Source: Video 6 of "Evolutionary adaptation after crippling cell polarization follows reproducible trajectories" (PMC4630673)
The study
The authors delete the polarity gene BEM1 in budding yeast (Saccharomyces cerevisiae, W303), let populations evolve in the laboratory, and build strains with defined gene deletions to examine growth and cell polarization. Bem1 helps to recruit and activate the small GTPase Cdc42; BEM3 encodes a GTPase-activating protein that inactivates Cdc42.

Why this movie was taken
It is one of a set (Videos 4–8) filming the same marker in different genotypes with the same image size and intensity values. These cells lack both BEM1 and BEM3 (label "bem1bem3"). The single grey channel is Spa2-Citrine, which marks the polarity site and the cytokinetic ring. Cells grow in a microfluidic channel with constant medium supply. Spinning disk confocal, 488 nm laser, 200 ms exposure; each frame is a maximum projection of seven planes 1 µm apart, every 2 min. The printed clock (hh:mm) runs from 00:00 to 08:00. One panel, no scale bar.

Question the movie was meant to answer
When, where and at how many sites does Spa2 concentrate in these cells between cytokinesis and budding?

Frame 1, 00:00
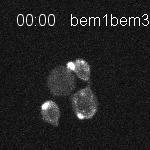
These budding yeast must choose one patch of cortex at which to grow each bud. In wild-type cells, Cdc42-GTP clusters there because Bem1 holds the activator Cdc24 near active Cdc42, so that activity recruits more activation. The patch directs actin cables, secretion and septins. Spa2, a polarisome scaffold, gathers at that site and in the growing bud, then moves to the mother–bud neck at cytokinesis, so Spa2-Citrine reports where the machinery is focused rather than Cdc42 activity itself. These cells lack Bem1's feedback but also Bem3, one of several GAPs that switch Cdc42 off; losing it may let weaker activation suffice. The movie asks whether Spa2 then forms one stable site, several, or a wandering one.

Polarity is already established in several of the four cell bodies. The small lower cell carries a broad Spa2 cap at one end, opposite a tapered pole. Its larger neighbour has one strong focus plus fainter cortical patches, so its Spa2 is not fully gathered into one place. The big round cell has only weak, diffuse signal, but an intense spot bulges at its contact with the upper cell. This is probably a small bud, though one frame cannot settle which cell owns it or exclude a site at a neck.

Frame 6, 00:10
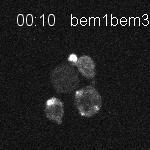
The two lower cells are polarizing without committing to a site: Spa2 gathers, but no focus holds it securely. In the larger one, the main focus persists for about 8 min while a second site on the flank brightens, fades and returns. By 00:10 the main focus has weakened sharply, a new one has appeared on the side facing the round cell, and three modest sites coexist. The smaller cell briefly switches poles: its cap dims as Spa2 concentrates at the tapered tip at 00:06, then the original cap recovers by 00:08.

Such exchange within one or two frames suggests clusters competing for a shared pool of polarity proteins. Probably, without Bem1's feedback, no cluster wins decisively, while loss of Bem3 lets new ones form, although this movie alone cannot separate the two deletions.

By contrast, the intense spot beside the upper cell stays single and becomes a rounder, more prominent knob, supporting a small bud. Its owner remains unclear.

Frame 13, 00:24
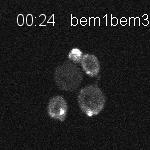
The bud now behaves like a normal polarized bud, while the unbudded cells still cannot hold a site. The bud enlarges, and its Spa2, which nearly filled it at first, becomes a cap at the far end with a dimmer base toward the round cell. That orientation makes the round cell its probable mother, and her dim body fits Spa2 being drawn into the bud. The upper cell, meanwhile, makes brief foci of its own.

The small lower cell keeps its cap until about 00:16. The cap splits into two foci by 00:20, fades, and by 00:24 Spa2 is concentrated near the tapered pole. In its larger neighbour, the site facing the round cell disperses; one flank focus is strongest at 00:22, but a nearby site dominates at 00:24. A tiny body between this cell and the upper one also brightens at 00:16–00:20, then dims.

Competition thus can leave one dominant cluster, but not a lasting one. Bud growth probably stabilizes polarity through septins and directed secretion, neither visible here.

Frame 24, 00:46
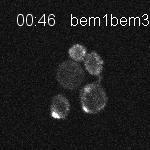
The smaller lower cell now holds one site, while its larger neighbour is still searching. In the smaller cell, Spa2 leaves the tapered pole within two minutes: by 00:26 it is concentrated on the opposite flank, appears there as two foci at 00:28, and forms one cap by 00:30–00:32. That cap persists and compacts through 00:46 as the rest of the cell dims, consistent with one cluster winning the shared pool. A lasting winner therefore seems possible without Bem1's feedback, although this cell lost an earlier cap and shows no clear bud yet.

In the larger cell, the dominant site keeps moving around the cortex, and at 00:46 a strong focus coexists with a weaker patch facing the round cell. The upper cell keeps no lasting focus.

The round cell's bud enlarges while its cap disperses, leaving Spa2 spread through it from about 00:36. This resembles the apical-to-isotropic growth switch, which Clb–Cdk1 drives in wild-type cells, so dispersal here is probably cell-cycle progress rather than failed polarity. No Spa2 ring marks its neck yet.

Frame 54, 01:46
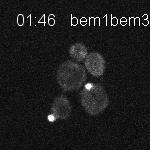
The round cell divides, while of the two lower cells only the smaller one holds a single site. The round cell's neck carries faint specks at 00:54 and an intense Spa2 spot by 00:58, as the bud dims sharply, confirming it as the mother. This jump within about four minutes fits recruitment for cytokinesis; in other yeast, Spa2 reaches the division site a few minutes before the actomyosin ring contracts (PMC5895073). The neck signal resolves into two spots by 01:22, probably one on each side of the division plane, and is essentially gone by 01:32. Neither mother nor daughter has established a lasting new site by 01:46, only brief cortical specks, although the daughter's diffuse Spa2 has recovered, probably as protein released from the neck.

The smaller lower cell keeps its site, now a knob beyond the cell outline, so it is probably budding. In its larger neighbour, two opposite poles compete: the lower site leads until about 00:58, the one facing the round cell takes over by 01:04, and both are strong at 01:20–01:28. From 01:30 the facing site dominates while the lower pole makes only weak returns. Slow competition can thus favour one site for a quarter of an hour, but dominance is not commitment, and no clear bud is visible there.

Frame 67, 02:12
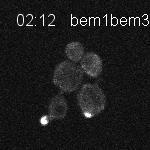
The larger lower cell swings its Spa2 between two opposite poles without committing to either. The site facing the round cell is alone at 01:46, but the opposite pole lights up by 01:50 and dominates at 01:54. The first site leads again at 01:58–02:06, then fades as the opposite pole returns at 02:08 and stands alone at 02:10–02:12.

One pole gains as the other loses, consistent with a limited shared pool. Repeated reversal might reflect delayed negative feedback: in wild-type cells, clusters can oscillate, vanish and re-form elsewhere because Cdc24 is inhibited by phosphorylation (PMC4728132). Bem1 normally promotes that phosphorylation (PMC5386590), however, so this brake may be weak here, and noise between two poorly reinforced clusters is an equally good guess. Return to the same two places hints at cortical landmarks, perhaps recruiting Cdc24 through Rsr1, which is not visible here.

The smaller cell's bud, by contrast, enlarges and keeps its Spa2 throughout, supporting the idea that an established bud stabilizes polarity. The recently divided mother flashes a patch on one flank at 01:52 and a speck at 02:00, but neither lasts; her daughter and the upper cell show only diffuse signal or faint, fleeting patches.

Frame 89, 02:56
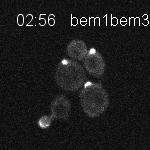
The recently divided round mother has begun repolarizing and shows the same unstable site choice. Her first strong focus appears by 02:18 on the side facing the oval cell above it, about three quarters of an hour after Spa2 left the neck. It stays bright to 02:26 while the mother's body dims, but by 02:28 has loosened into a faint arc. Weak patches follow, then a single focus on a different flank from 02:50, intense by 02:56. The oval cell polarizes too: foci at opposite poles from 02:46 resolve into one by 02:56, too recent to call lasting.

The larger lower cell still alternates. The site facing the round cell leads at 02:16–02:20, both poles share Spa2 at 02:24, the facing site leads again at 02:30–02:32, the opposite pole at 02:36–02:38, the facing one at 02:42–02:44, the opposite once more at 02:48, and the facing one by 02:52–02:56. Reversals every 6–10 minutes are far quicker than a bud takes to form, so neither site has long to direct growth.

The smaller cell's bud keeps growing as its Spa2 shifts from nearly filling it to a distal cap, then a dimmer, broader distribution, probably the start of its isotropic switch.

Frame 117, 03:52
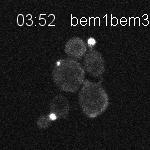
The cells now show all three outcomes: a site that becomes a bud, one that fails, and one that keeps moving. The oval cell holds its single focus from 02:56 onward, and by 03:52 Spa2 fills a rounded knob beyond the cell outline, so this winner has probably made a bud.

In the larger lower cell, the site facing the round cell lasts from about 02:52 to 03:48, its longest dominance yet, then is gone by 03:52. Spa2 spreads instead as a faint crescent along the far side, extending onto a flank it has not favoured before. Persistence alone therefore does not guarantee budding. In other work Cdk1 activity is needed for a bud to emerge even where Cdc42 is already active (PMC5536948), so this cell may not have been in the right cell-cycle state, although nothing here reports it.

The round mother loses her flank focus by 03:08 and at once gathers Spa2 on the lower edge facing the larger lower cell, brightest at 03:12. That site has faded by 03:16, leaving weak patches, and she refocuses near the first flank from 03:40. Such moves between sites fit competition for one pool.

The smaller cell's bud spreads its Spa2 by 03:06, supporting the isotropic switch, then dims as Spa2 jumps to the neck between 03:36 and 03:38. Cytokinesis targeting thus works without Bem1 and Bem3.

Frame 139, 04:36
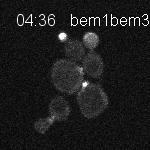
The same genotype gives opposite outcomes in a mother and her own daughter. The small round cell above the round mother, born from her in the earlier division, forms a broad cap at 03:54–03:58, a patchy one at 04:02–04:06, then one compact focus at 04:08. That focus grows into a knob beyond the cell outline as the body dims, probably a young bud, about two and a half hours after her birth.

The round mother's focus stays bright and seems to project from her edge until 04:32, yet by 04:34 it has gone without leaving a visible bud, and a weak patch appears on the opposite flank at 04:36. A site can thus fail abruptly after about 50 minutes, although the cause is not visible. In the larger lower cell, the site facing the round mother re-forms by 04:10–04:18, is lost while a different focus on the far side peaks at 04:22–04:24, and returns at 04:36. The facing site thus keeps recurring, whereas its rivals now arise at several places on the far side, including that focus and a broad flank crescent.

The oval cell's bud is now confirmed: its Spa2 forms a distal cap at 04:00, then spreads evenly by 04:36, consistent with isotropic growth. The smaller lower cell's neck signal shrinks to faint patches, as expected late in cytokinesis.

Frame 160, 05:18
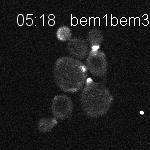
Cells with a bud move Spa2 through an orderly programme, while unbudded ones keep redistributing it. The oval cell's bud holds even Spa2 until about 04:52. A neck signal appears by 04:56 and is intense by 04:58, as the bud dims, consistent with redeployment for cytokinesis. The small round cell's knob is now confirmed as a bud: it enlarges and its Spa2 forms an outer cap by 04:44, fills more of the bud with a crescent still present at 05:14, and is largely spread by 05:18, probably the start of the isotropic switch.

In the larger lower cell, the site facing the round mother survives the interval, but only after a real contest. A rival on the far flank brightens from 04:52 and is strongest at 05:02–05:12; near 05:06 the facing site falls to about half its earlier signal, then recovers before the rival fades by 05:18. The cell outline is drawn to a blunt point at that rival, perhaps from slow local growth without a bud. The round mother loses one patch by 04:54, lights her lower edge from 05:04 with a bright patch at 05:08, then refocuses toward the oval cell from 05:12, again near a previously used flank.

The smaller lower cell's remaining neck Spa2 now lies on the daughter's side, suggesting the pair has divided.

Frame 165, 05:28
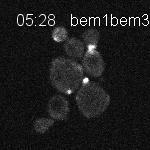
The round mother moves her polarity from one cortical site to another within about eight minutes, again without committing. Her focus toward the oval cell is strong until 05:20, then loosens to a faint patch by 05:24. On her lower edge, Spa2 flashes as a speck at 05:22, dims, broadens at 05:26 and becomes one compact focus at 05:28. The overlap and stuttering rise fit two clusters exchanging a limited pool better than one patch sliding along the cortex.

In the larger lower cell, the site facing her stays compact and unrivalled. It now sits as a small knob at the cell edge, possibly a young bud, but this cell's earlier failures call for caution.

The oval cell's neck Spa2 spreads toward the mother and becomes two-lobed from 05:24, probably marking both sides of the division plane as cytokinesis proceeds. The smaller lower cell's daughter loses her last neck patch by 05:28, consistent with completed division. The small round cell's bud keeps Spa2 throughout; its edge speck is too brief to interpret.

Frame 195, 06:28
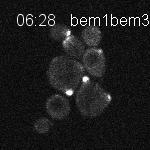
The round mother now settles on one site after a brief contest. Her abandoned flank facing the oval cell regains a focus by 05:34, outshines the lower site at 05:40–05:42 and still matches it at 05:50, then fades by 05:54. From then on the lower focus stays bright and projects beyond her edge, possibly a young bud, though a similar site of hers failed earlier.

The larger lower cell keeps its knob for the whole hour with almost no enlargement, while Spa2 repeatedly returns to the far flank: from 05:46 to about 06:10, and again from 06:20, strongest at 06:26. Even a lasting site thus neither excludes a rival nor ensures outgrowth. Over this hour the two sites no longer rise and fall in clear opposition, so competition alone does not explain the delay.

The small round cell's bud moves its Spa2 to the neck by 05:58, and by 06:28 this has split into two patches, consistent with late cytokinesis. The oval mother's neck signal wanes by 05:36, then she refocuses at one corner of her old division face from 05:44; by 06:18 that focus has been replaced by one at the opposite corner, bright at 06:20–06:24. Both positions lie beside the division site, as an axial landmark would predict. The smaller lower cell and its daughter remain diffuse.

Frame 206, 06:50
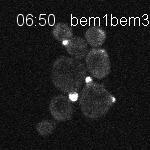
The round mother has now probably committed to a bud. Her lower focus survives brief patches inside her outline and on the flank facing the oval cell at 06:32–06:34, and a faint return there at 06:40. Between 06:42 and 06:50 it swells into a bright, round knob as her body dims, suggesting that growth began only after a long-lived cluster outlasted its rivals.

The larger lower cell still lacks that step. Its knob does not enlarge, while the far pole fades by 06:36–06:40 and returns as a compact focus by 06:48–06:50. The knob is a little stronger at 06:40, yet keeps its usual signal when the rival returns, so a shared pool is only weakly supported here; the far site may be turning over on its own.

The small round cell probably repolarizes almost directly from cytokinesis: its patch condenses by 06:32 into one focus beside the division site, which persists as the daughter's patch fades. An axial landmark may guide it there. The oval mother's Spa2 spreads along her old division face at 06:36, refocuses at one corner by 06:40, then weakens; her daughter shows only transient patches.

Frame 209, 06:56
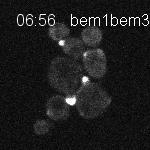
The round mother's bud is now polarized within itself. The knob that was almost uniformly filled at 06:50 widens, and its Spa2 becomes a crescent along the far side, notched toward the mother from 06:52. That distal cap fits early apical growth and makes her commitment nearly certain, since earlier buds here passed through the same stage.

The larger lower cell again loses its rival without advancing: the far-pole focus weakens after 06:52 and is gone by 06:56, while the knob stays equally bright. The knob does not visibly gain what the far pole loses, though near-saturation would hide a small gain. At 06:54 the knob's signal is briefly two-lobed along its axis, then round again, possibly Spa2 at both tip and base, though one frame cannot show that a neck is forming.

The oval mother switches corners of her old division face within two minutes, and the new focus already weakens by 06:56. Her landmarks probably restrict where clusters arise without making any of them last. The small round cell keeps its single focus. The smaller lower cell shows a faint patch near its daughter, too new to interpret.

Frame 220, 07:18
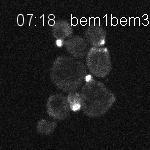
The round mother's bud confirms her commitment: it lengthens between the two lower cells while Spa2 retreats from a near-complete fill to a cap at the far tip, with a dim base from 07:04 onward. Secretion is therefore probably focused on the tip, so a cell that searched for hours can still run normal apical growth once anchored.

The larger lower cell keeps its knob bright and, for now, unrivalled, as its far pole stays empty. The knob still hardly grows, so a competing cluster cannot be the only thing holding this cell back. The small round cell's focus swells into a rounder knob while her body stays dim, possibly a young bud.

The oval mother lights both corners of her old division face at 07:00; one then dominates, compacts at 07:14 and breaks into small patches by 07:18. Her daughter gains a strong focus facing her by 07:18, again near the division site, hinting that axial landmarks bias where clusters form. The smaller lower cell's patch disperses along its cortex.

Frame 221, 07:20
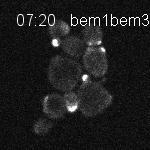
On either side of their old division plane, the oval mother and her daughter change polarity in opposite directions within two minutes. The mother's scattered patches gather into one compact focus at a corner of that face, leaving a faint patch at the other. Meanwhile, the daughter's strong focus weakens as a second appears at the opposite corner of her face. The pair has probably separated, so each cell is likely redistributing its own Spa2 rather than exchanging it. Repeated use of these corners fits axial landmarks left in a ring around the division site, seen edge-on: they would offer several starting points without choosing a winner.

The smaller lower cell gathers its dispersed signal into a short crescent on the flank away from her daughter's neck, too new to call a site. The round mother's bud keeps its distal cap. The larger lower cell's knob remains dominant without growing; its far pole carries only a faint crescent, not yet a convincing rival.

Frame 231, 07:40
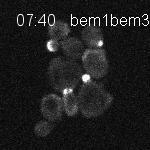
The round mother's bud ends apical growth and switches its Spa2 to cytokinesis. The distal cap loosens from 07:26 and spreads partway up the bud, regathers into a two-lobed tip patch at 07:36, and after specks at the neck at 07:38 an intense, uneven band marks it by 07:40 as the bud dims. A jump within about four minutes fits Spa2 redeploying from a shared pool, probably under cell-cycle control rather than through polarity competition.

The larger lower cell's knob finally enlarges: its bright area was nearly constant for two hours, but is about half as large again by 07:40, as a rounder body with a dim link to its mother. It is probably a true bud after hours of searching. The far pole flashes once more at 07:32, then fades, so growth starts despite a brief rival.

The small round cell's bud is now confirmed by its distal crescent and dim base. The oval pair diverges: the daughter keeps one corner focus as the other fades, while her mother loses hers by 07:24 and forms only broad, weak patches at the opposite pole, then on her flank. The smaller lower cell's crescent disperses, so it was not a lasting site.

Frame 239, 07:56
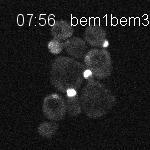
The round mother now commits her bud's Spa2 to cytokinesis while the larger lower cell's bud grows from its tip. Her uneven neck band becomes one intense, compact signal by 07:42 and stays unsplit as the bud dims further. Recruitment is thus fast, but division is not yet visibly complete.

In the larger lower cell, Spa2 moves gradually outward from the mother, leaving a dim base behind it while the far pole fades. This supports a true bud with secretion focused at its tip; anchoring has probably ended the alternation, at least for now.

The small round cell's bud loses its distal crescent almost at once and, after some patchiness, is evenly filled and dimmer by 07:56, consistent with the isotropic switch.

The oval mother keeps only a weak flank patch, whereas her daughter holds one corner focus. The smaller lower cell forms two specks by 07:54 on the cortex away from her daughter, then a weaker patch, so she is searching again.

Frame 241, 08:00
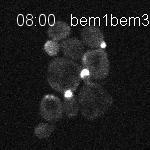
The cells end the movie at different stages of the cycle, and only those with an anchored bud use Spa2 in an orderly way. The round mother's neck signal stays compact, bright and unsplit, about as large at 08:00 as when it first compacted at 07:42. No ring constriction can be read from it: the signal is saturated, and in other yeast Spa2 does not follow the contracting ring down to a dot (PMC5895073). The larger lower cell's bud carries Spa2 as a cap notched toward its mother by 08:00, and her far pole is now empty, so apical growth continues without a rival. The small round cell's bud stays evenly filled.

The unbudded cells remain undecided. The smaller lower cell's patch sharpens to one focus at 07:58, then becomes two specks; the oval mother keeps a weak flank patch, while her daughter holds her single focus.

Cells lacking Bem1 and Bem3 can thus polarize and bud, but some only after hours in which several, often recurrent, sites form and fail. What losing Bem3 adds cannot be read from these cells alone, because they carry both deletions.

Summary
Budding yeast gather Spa2 where Cdc42's downstream machinery is focused, then move it to the neck for cytokinesis. Without Bem1 and Bem3, these cells still polarize, but unbudded cells often gain, lose and exchange sites before one becomes a bud. The larger lower cell alternated between two opposite poles until about 02:50, then met rivals elsewhere on its far side while the site facing the round mother kept recurring. From about 04:36 that site persisted as a small knob, which enlarged into a probable bud only after about 07:30. The round mother lost Spa2 from her neck by 01:32, tried several sites, and committed to a bud around 06:42–06:50; her daughter, born in the same division, held her winning site from 04:08. The smaller lower cell (bud by 01:46) and the oval cell (by 03:52) settled sooner.

Once a bud formed, Spa2 usually ran an orderly course: tip cap, wider spread, then neck, reached within about four minutes at 00:58 in the round mother, 03:38 in the smaller lower cell and 04:58 in the oval cell. An established bud therefore probably stabilizes polarity, while the slow, variable step is the first commitment.

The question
Between cytokinesis and budding, Spa2 usually concentrates at one dominant site at a time, with two or three sites coexisting during contests and diffuse intervals between. Sites appear around the cortex, sometimes beside the old division face, and often return to earlier places. After the round mother's division, focusing began at 02:18, but budding took until about 06:45, five hours after Spa2 left her neck; her daughter needed about two and a half hours to hold a lasting site.

The movie answers this partly. At 02:12 the larger lower cell has one site at its far pole; at 05:18 its site faces the round mother, who carries a flank focus and a lower patch; at 07:18 the oval pair shows corner sites. In the companion wild-type film, one mother instead keeps a single Spa2 focus beside her old neck from the end of cytokinesis until she buds there. In the companion *bem1*-only film, a focus persists from about 01:20 to the end without budding, so long-lived failed sites are not special to losing Bem3. Few cells complete the whole interval, some bud ownership is uncertain, and projection hides depth.

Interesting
1. The larger lower cell's two poles gain and lose Spa2 in opposition (01:46–02:56), but not between 05:28 and 07:20. The early alternation suggests a shared pool; what drives the reversals is a guess. The known negative feedback through Cdc24 phosphorylation (PMC4728132) is promoted by Bem1 (PMC5386590), so it may be weak here and noise may suffice. Imaging a Cdc42-GTP reporter with Spa2, in cells with non-phosphorylatable Cdc24 or altered Cdc24 dose, would test it.

2. Its later site stays a knob with little growth from about 05:28 to 07:28. Focused Spa2 may not suffice for budding without Cdk1 activity, which bud emergence needs even where Cdc42 is active (PMC5536948), or without septins or secretion. I am fairly sure of the delay, not its cause. Whi5, septin and exocyst markers could show which step precedes growth.

3. Sites recur at the corners of the oval pair's division face (05:44–07:20), which suggests axial landmarks around the division site. Old-division remnants are an unlikely attractant, because they carry Nba1–Nis1, which antagonizes Cdc42 (PMC7328677). Confidence is low: few cells are visible, and whether this strain's landmark proteins are intact is not shown, although wild-type rebudding beside the old neck makes it plausible. Deleting RSR1 or BUD3 and mapping sites relative to bud scars would test it.

